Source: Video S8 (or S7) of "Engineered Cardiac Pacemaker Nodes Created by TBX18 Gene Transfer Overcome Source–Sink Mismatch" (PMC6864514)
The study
The authors transduce neonatal rat ventricular myocytes with adenovirus carrying TBX18 (with ZsGreen), or GFP as control, and form spheroids of about 1000 cells. About 150 spheroids are patterned as an electrical "source" next to a monolayer of untransduced ventricular myocytes, the "sink".

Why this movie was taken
It is one of the optical mapping recordings of the patterned cocultures. The whole construct is loaded with the calcium dye Rhod2-AM (signal rises with intracellular calcium) and filmed on day 9 or 10 at 500 frames per second; the system maps an area of up to 3 × 3 cm. The image appears pseudocoloured, with a dark blue background; the colour scale is not given. The layout is probably design ii, with source and sink touching along one border; design iii (longer sink) is not excluded. Whether the spheroids are TBX18 or GFP, and which part of the outline is the source, is not labelled. The printed counter has no unit; there is no scale bar.

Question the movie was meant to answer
Where do spontaneous calcium waves start in the coculture, and how do they travel, if at all?

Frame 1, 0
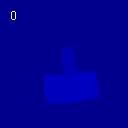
Two joined populations of heart muscle cells make up this construct: spheroids that should act as a pacemaker source, and a monolayer of quiescent-by-default ventricular myocytes, the sink they must drive. In a working pacemaker, source cells depolarise spontaneously between beats. Once they reach threshold, current passes through gap junctions into neighbours, whose L-type channels open and trigger calcium release from the sarcoplasmic reticulum. Rhod2 reports that calcium, so it marks excitation slightly after the action potential. The difficulty is source–sink mismatch: conduction is least safe where few cells must excite many, and weak coupling inside a pacemaker can protect it from that load, as in the sinoatrial node [PMC4244803]. TBX18 is meant to strengthen the source by reprogramming myocytes toward a nodal state, with greater automaticity and weaker coupling. Neonatal myocytes can also beat spontaneously, so a wave could begin in the sink.

At clock 0 the tissue's state cannot be read: the signal is close to background, with only a faint, even trace of a narrow arm and the broad block it joins, so this is probably an empty first frame rather than diastole. The arm is possibly the source, but its shape alone cannot establish that.

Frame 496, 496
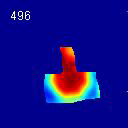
The arm acts as the pacemaker for the whole construct, and its excitation captures the block on every beat. A small group of cells at one corner of the arm's free end fires first, near clocks 136, 288 and 440; the first beat is already crossing the arm at 16, with its front leading on that same side. Release crosses the arm as an oblique front in about 40 counts and enters the block near 32, 184, 336 and 488, so beats recur regularly about every 152 counts. At 496 the wave has passed the junction and fans out in a rounded front, while the far corners remain low. Gap-junction current probably carries it. The narrow-to-wide junction is where mismatch should be worst, yet the front gets through.

The corner that fired first is already dimming, as expected if SERCA and Na⁺/Ca²⁺ exchange are clearing calcium there. Around 80, 248 and 416, calcium is intermediate and highest in the block's far margin, fitting late-activated cells recovering last.

This strengthens the arm as source, though neither its identity nor TBX18 is proven.

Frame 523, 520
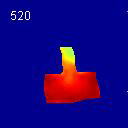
The sink is now fully captured, and the construct passes from spreading excitation to calcium clearance. The release wave crosses the rest of the block within about 8 counts. Only its two far corners lag at clock 504, and by 512 they too are high, so no conduction block shows at this resolution. The front then has no resting tissue left to excite. The arm keeps dimming beside the fully active block, so the wave does not re-enter it, probably because its cells are still refractory.

Recovery retraces the activation path: calcium falls first at the arm's tip, then along the arm, and by 520 a tongue of lower signal reaches through the junction into the block. Release is abrupt, whereas decline is gradual, as expected when synchronised ryanodine-receptor opening is followed by slower SERCA and Na⁺/Ca²⁺ exchange. Earlier firing could explain the arm's lead, but intrinsically faster clearance there is not excluded.

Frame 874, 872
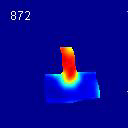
The pacemaker pauses, then fires again from the same corner and along the same route. At the earlier rhythm of about 152 counts, a beat was due near 640, but calcium keeps falling in both arm and block from 576 to 816 with no transient in either. So the arm itself is silent, rather than firing without capturing the sink. About 384 counts separate the two beats, so automaticity is irregular; the cause is not visible.

From about 824 calcium rises at the corner of the arm's tip that led the earlier beats, and an oblique front leads down that side. By 872 release fills the arm and bulges through the junction into the well-rested block, while the trigger corner is already dimming. The pause therefore changed when the focus fires, not where.

After the earlier beat, arm and block each lost half of their transient in about 48 counts. The arm then stays higher than the block for longer, but each place appears scaled to its own brightest moment, so that difference says little about removal rate. The arm's slow fall from its early, raised resting level may mean its calcium load is easing as beats stop, or may be dye drift.

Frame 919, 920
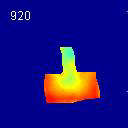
The sink is captured again after the long pause, so the source's drive is repeatable even though its timing is not. From the junction, release spreads through the block as a nearly symmetrical, rounded front. By 880 only the side margins and far corners remain low, and by 888 almost the whole block is high, with the far corners still completing. That symmetry suggests fairly even gap-junction coupling among the sink myocytes, with no block or preferred direction visible at this resolution. Crossing takes about 16 to 24 counts, much as in the earlier beats, so the pause did not obviously change conduction.

Clearance then takes over and is slower: calcium falls from the arm's tip, and from 904 a widening zone of decline spreads from the junction, leaving the far margins highest at 920. The cells that fired first are thus the first to recover. No second focus or re-entry appears.

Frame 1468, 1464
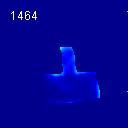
The construct falls silent for its longest pause yet: neither arm nor block shows another beat, and calcium drains toward the lowest level since the beats began. The decline runs steadily through every moment with no transient, so the pause exceeds 550 counts since the 872 beat. The sink offers no escape beat, so its myocytes appear to depend on the arm for excitation. Why the arm stops is not visible; weak automaticity or electrical loading by the sink is possible.

Clearance is fast, then slow. Most of the transient has gone by 1008, but the arm goes on settling to 1464, far below its level between the early beats. Those early rests were therefore probably incomplete recovery, with calcium held up in the arm by the fast rhythm, although slow dye drift would look the same. Thin rims at the block's margins barely change, so they are probably edge or dye effects, not firing cells.

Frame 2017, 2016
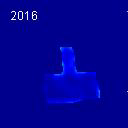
The arm ends its long pause by firing again, but from a different place: the pacemaker site has moved across the arm's free end. In the earlier beats one corner led; now calcium rises first, from about clock 1608, in a few cells at the opposite corner, while the old trigger corner, its base and the whole block are still at rest. By 1648 the oblique front slants the other way, leading on the new side. The first focus has probably fallen silent, so that slower pacemaker cells across the tip could take over. In the rat right atrium the leading site also jumps between two separate regions as rate changes [PMC7770336]. What silenced the first focus is not visible.

The sink still follows. Release enters the block near 1672, and by 1744 the entire block carries a declining transient, lowest at the junction and highest at the far margins. The junctional route is unchanged, so the sink's activation does not depend on which corner leads.

About 800 counts separate this beat from the last, yet the quiescent interval cost the arm neither its excitability nor its ability to drive the sink. Both are back near deep rest at 2016, with no further beat.

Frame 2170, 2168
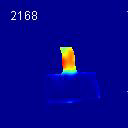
The new pacemaker focus fires a second time: a small group of cells at one corner of the arm's free end, the site that took over at 1608 and not the one that led the early beats, fires first while the rest of the construct is at rest. Calcium is confined to that corner at clock 2120, crosses the tip as an oblique front by 2144, and reaches the arm's base by 2168 with the front nearly straight. The same origin twice, about 500 counts apart, suggests that the shift is lasting rather than a single stray beat. Since the slant has reversed from the early beats, it reflects the off-centre trigger rather than fixed uneven coupling across the arm.

The arm takes roughly 48 counts to activate, whereas the similarly deep block took about 16 to 24, so conduction is slower in the arm. Weak gap-junction coupling could explain this and would shield the focus from the sink's load, but spheroid packing could do the same. The tip is already clearing calcium. The block remains at rest, so capture is not yet shown for this beat.

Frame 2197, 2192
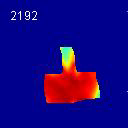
The new focus in the arm captures the sink, completing a beat that can be followed from trigger cells to far margin. The release wave passes the junction without a visible stall: by clock 2176 it bulges into the block as a rounded front, by 2184 it reaches the far margin, and by 2192 nearly every sink myocyte has high calcium. The one far corner still rising is among the last to fire, and lies farthest from the junction, so path length could explain its lag without local block.

The front covers nearly half the block's depth in 8 counts, against about a fifth of the arm's length in the same time, so it travels two to three times faster in the block. It reaches that pace as soon as it is past the junction and advances by similar steps after that. That points to faster conduction among the sink myocytes, not to a slow, loaded start that is later relieved, though 8-count steps are coarse.

The arm's outer half is already clearing calcium, unevenly, with one side staying higher. No second focus appears in the block.

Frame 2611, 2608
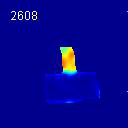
The arm begins another beat after a full recovery, and its excitation has just reached the sink's doorstep. Calcium rises first near clock 2552 in the tip corner that led the two previous beats. At 2608 it is high along the arm, the front lies nearly straight across its base, and the block is still at rest apart from a faint rise at the junction. Capture is therefore not yet shown. The trigger corner is already dimmer, as expected for the cells that fired first.

Before this, the 2192 transient drained quickly, then slowly: by 2264 the arm's outer half was lowest and the block's far margin highest, and both approached rest by 2544.

Matching front positions at 2168 and 2608 give about 440 counts between beats, after intervals of roughly 800 and 500. Automaticity may be recovering in the new focus, but three irregular intervals cannot establish a trend. The faint far-margin patch does not spread, so it is probably not a focus.

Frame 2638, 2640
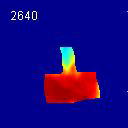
The arm captures the sink again, so every beat so far has driven the block, however irregular the interval. The release wave crosses the junction without visible delay: by clock 2616 it forms a rounded cap covering less than half the block's depth, and by 2624 it reaches the far margin and spreads sideways. More cells fire in this second step because the front is wider, but its advance is about the same as in the first. The wave therefore runs at a fairly steady pace in the block, well above its pace in the arm.

By 2632 nearly every sink myocyte has high calcium. The same far corner looks incomplete at 2640; it fires only slightly after its neighbours, and its transient now stays below its own early peak.

The arm's transient also peaks lower than in the early beats, while its resting level has fallen with it. This may be a falling calcium load or dye drift. Arm and block cannot be ranked against each other because each place appears scaled to its own maximum. The arm clears from its tip, again with one side staying higher, and slight decline begins just inside the junction.

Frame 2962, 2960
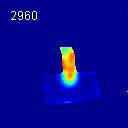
The same pacemaker region fires again: at clock 2904 calcium rises only in a small group of cells at one corner of the arm's free end, as at 2120, while the rest of the construct is at deep rest. By 2960 the arm is active, its tip is already clearing calcium, and a rounded front has entered the block. That takes about 56 counts, as in the beat from 2120, so conduction looks reproducible and irregularity lies mainly in when the focus fires. The cap is still little wider than the arm and most of the sink is at rest, so capture has begun but is not complete.

Comparing similar front positions at 2616 and 2960 gives about 344 counts between beats, after roughly 800, 500 and 440. Since this corner took over from the one that led the early beats, its intervals have shortened each time. Recovery of automaticity in the new focus is now more credible, though the cause remains hidden.

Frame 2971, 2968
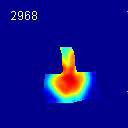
The sink is now being captured within a very short time, with the release wave spreading from the junction almost to its edges. In 8 counts the small cap grows into a broad, rounded front. Its leading edge reaches the far margin, where calcium is still only partly risen, while both far corners and one side margin stay low, so capture is nearly complete. The front has advanced about half the block's depth, not much more than in the step that carried it past the junction. Far more cells fire because it is wider, so faster conduction in the monolayer explains the speed without a relief of source–sink mismatch. The shorter interval before this beat has not visibly slowed the sink.

Just inside the junction, where myocytes fired only moments ago, calcium is near its peak. The arm's base also rises further while its outer half clears, one side again lagging, which is the order in which these cells fired.

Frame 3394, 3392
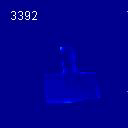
The construct completes its beat and then falls silent, as the pacemaker fails to keep up its recent shortening of intervals. Both far corners and the side margins, still low at clock 2968, carry a declining transient by 3040, so the sink was fully captured. Calcium is then lowest in the arm and around the junction and highest along the far margin, retracing activation. Most of the transient is gone by 3112. A slow tail to deep rest at 3392 fits SERCA and Na⁺/Ca²⁺ exchange working against a shrinking calcium load.

No beat appears at any sampled moment, and a full transient should have outlasted the gaps. About 430 counts have passed since the front stood at the junction at 2960, against 344 before, so the steady recovery of automaticity I suggested does not hold. The sink again makes no escape beat. A faint spot at the arm's tip corner persists from 3112 without spreading, so it is probably an edge effect, not a new trigger.

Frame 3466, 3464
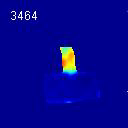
The pacemaker ends its pause at its recent site: calcium first rises strongly in a few cells at the same corner of the arm's free end as at 2120 and 2904. A lasting focus there looks well supported for every beat since 1608, although the early beats began at the opposite corner. About 500 counts separate the last two starts. I called the faint spot there an edge effect at 3392. Because it marks the cells that then fire, raised resting calcium is also possible, though its persistence from 3112 argues against a simple pre-beat ramp.

Release barely spreads between 3408 and 3416, then crosses the arm obliquely and straightens by 3464. The slow start fits a small group of cells struggling to charge resting neighbours. From 3416, the arm takes about 48 counts to activate, as in the 2120 beat, so irregular timing does not visibly alter conduction.

The tip is already clearing calcium. Beyond a faint rise at the junction, the sink remains at rest, so capture is not yet shown.

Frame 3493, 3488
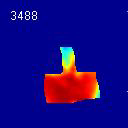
The sink is captured again after the roughly 500-count pause, another beat that can be followed from the trigger cells at the arm's tip to the far margin. By clock 3472 the release wave forms a rounded cap just inside the junction. By 3480 it has reached the far margin, with the side margins and far corners still low, and by 3488 nearly every sink myocyte has high calcium. The roughly 24-count crossing matches the beat from 2168, so long rest changes when the source fires, not visibly how the sink conducts.

The same far corner again looks incomplete beside the opposite one. It fires only about a count later, which its slightly longer path can explain. It mainly looks lower because its transients now stay below their own early peak, as they do in the arm, so neither local block nor slow conduction needs to be invoked.

The arm's tip is clearing calcium while its base is still high, probably because those cells fired last, though spatial smoothing from the block may add to this. No second focus or re-entry appears.

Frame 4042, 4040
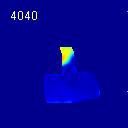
The pacemaker picks up its pace: after the roughly 500-count pause, the arm drives another beat and starts a third, with the sink following the one that can be followed through. Calcium rises near clock 3696 in the recent trigger corner. At 3768 the front fills the block's centre while the far corners and one side margin are still low, and by 3856 the whole block carries a declining transient, so capture was complete. Matching front positions give intervals of roughly 285 and then 305 counts. These are the shortest since the opening rhythm, but two cannot show that automaticity has stabilised.

The third beat starts near 4000 in the same corner. At 4040 calcium is high in the arm's outer half, with an oblique front leading on the focus side. The arm's opposite side is still at rest; it is also the side that stayed high during clearance at 3488 and 3768. Later activation therefore probably explains much of that uneven clearance, without slower calcium removal there. The sink is near deep rest, and capture of this beat is not yet shown.

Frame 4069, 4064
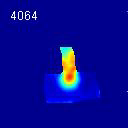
The arm's excitation has crossed into the sink, so capture is under way for this third beat of the faster run. The oblique front straightens as the side opposite the focus catches up, reaching the arm's base at clock 4056 and forming a rounded cap over nearly half the block's depth at 4064. The straightening fits geometry: path lengths from a corner focus even out along a narrow strip. Matching caps at 3472 and 4064 give two intervals averaging about 296 counts, so the faster rhythm is holding briefly.

Source–sink mismatch should slow the wave just past the junction, yet it covers more than twice the ground in those 8 counts that it covered in the previous 8 along the arm. This again favours intrinsically faster conduction in the monolayer, probably from stronger coupling or excitability, strong enough to outweigh the load of the widening.

The arm clears from its tip and focus side, where cells fired first, while cells just inside the junction are only now reaching their peak. The rest of the sink remains at rest.

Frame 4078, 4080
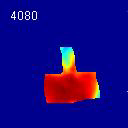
The sink is captured for the third time in this faster run, and the intervals of about 300 counts have not visibly slowed it. By clock 4072 the release wave has gone from a small cap to a broad, nearly symmetrical front touching the far margin, with both far corners low. By 4080 almost every sink myocyte has high calcium. The crossing takes about 24 counts, as after pauses of roughly 500, so the myocytes probably recovered their excitability fully.

The front widens by about as much on each side in this step as it advanced in the one just past the junction. The sheet therefore conducts at a fairly even speed in all directions, and the apparent surge in active area comes from the lengthening front, though sampling is coarse.

The same far corner still looks lower, but it fires barely later than the opposite one.

The arm clears from its tip and focus side, with no re-entry visible.

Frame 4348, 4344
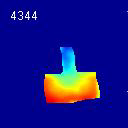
The pacemaker focus fires again, and sooner: matching broad fronts at clocks 4072 and 4304 are about 232 counts apart, after roughly 285 and 305. This is the shortest interval since the opening rhythm, so automaticity is again faster, though still irregular. The sink first recovers, with most of its calcium cleared by 4168 and near deep rest by 4256. From about 4232 calcium rises only in the recent trigger corner of the arm's tip, so this focus has now led every beat since it replaced the opposite corner after 872. Even so, it has not regained the 152-count pace of the first one.

By 4304 release reaches the block's far margin, with its far corners still low, and by 4344 the whole block carries a declining transient. Capture is therefore complete, and the shorter rest has not visibly caused block.

Clearance again spreads from the tip and junction. The late-firing far corner is lower than its neighbours and the opposite corner. Its transient has shrunk relative to its own early peak, which fits a local change in calcium load or dye over the recording better than a conduction defect.

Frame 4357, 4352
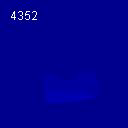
The construct probably did nothing abrupt here: at clock 4352 Rhod2 signal drops to background in arm and block together, which looks like the recording ending or a blank frame rather than calcium removal. SERCA and Na⁺/Ca²⁺ exchange took roughly 70 to 110 counts to clear four-fifths of a transient in earlier beats, always from the arm's tip and junction toward the far margins. They could not plausibly empty the highest-calcium myocytes within 8 counts. The faint block-shaped trace is probably image carry-over.

The end of this beat is therefore unseen, and the drop says nothing about source failure or cell death. The last readable state is a fully captured sink beginning to recover. Across the movie every beat came down the arm and reached the block, but not from one place: the beats up to 872 began at one corner of the arm's tip, and all those after the long pause began at the opposite corner. Source identity and TBX18 remain unproven.

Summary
The construct works as a one-way excitation pathway. A few cells at a corner of the arm's free end fire spontaneously, and calcium release spreads down the arm and into the block, probably by gap-junction current. SERCA and Na⁺/Ca²⁺ exchange then probably clear the calcium more slowly than it rose: half in about 40 to 55 counts, four-fifths mostly in 70 to 110. Thirteen beats occur. The first five enter the block near 32, 184, 336, 488 and 872, and those whose onset is seen (136, 288, 440, about 824) begin at one tip corner. After a silence of about 800 counts, the other eight (onsets near 1608, 2112, 2552, 2896, 3400, 3696, 4000 and 4232) all begin at the opposite corner. Intervals run 152, 152, 152, 384, 800, 504, 440, 344, 512, 288, 304 and 232 counts. Each wave crosses the arm in about 40 to 50 counts and the block in about 24, then the tissue recovers from the tip outward. The first moments (0 to 8) and the last (4352) are probably blank frames. Each place appears scaled to its own brightest moment, so arm and block levels cannot be compared directly.

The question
Partly answered. Where waves start and how they travel is clear: they begin at one corner of the arm's tip and later at the other, cross obliquely, reach the arm's base (2168, 3464, 4056), and fan through the junction to the far margin and corners (2176–2192, 3472–3488, 4064–4080). All thirteen beats captured the block. No block-initiated beat, re-entry or conduction failure was seen. What the movie cannot show is whether the arm is the spheroid source or carries TBX18. If it does, the result fits successful source-to-sink pacing. Another recording from the study, with a similar arm and block, behaves in the opposite way: the block fires first, steadily every 117 to 126 counts, and the wave invades the arm backwards. In a third, with a longer sink, the arm leads about every 1200 to 1300 counts. So the arm does not win merely because of the shape, but these recordings are unlabelled too, so neither a TBX18 effect nor real speeds follow. If the counter counts camera frames at 500 per second, the intervals here span about 0.3 to 1.6 s.

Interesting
1. The pacemaker site jumps across the arm's tip during the long silence, and the rhythm changes with it: 152 counts at first under the first corner, 232 to 512 under the second. The jump is certain. A faster focus that failed, letting a slower one take over, is my guess; the rat right atrium also switches between two discrete pacemaker regions as rate changes [PMC7770336]. Resting calcium in the arm fell over the same period, which could be cause, consequence or dye drift. Longer voltage-and-calcium recordings, with If or ryanodine-receptor block, would show whether one clock ran down.

2. The arm conducts two to three times more slowly than the block, and the wave speeds up as soon as it passes the junction, where mismatch should slow it. I am fairly sure of the speed difference; within the block no further acceleration can be measured. Weak coupling in the arm could protect the focus, or spheroid packing could slow the wave. Connexin-43 staining and arms of varied width would separate these.

3. Both foci sit at free corners, as far from the block as they can be. Low electrical load there could favour firing, or the arm's tip may simply hold the most automatic cells. The location is well supported, the reason is a guess. Trimming the tip, or repeating the pattern in several constructs, would test whether geometry sets the site.

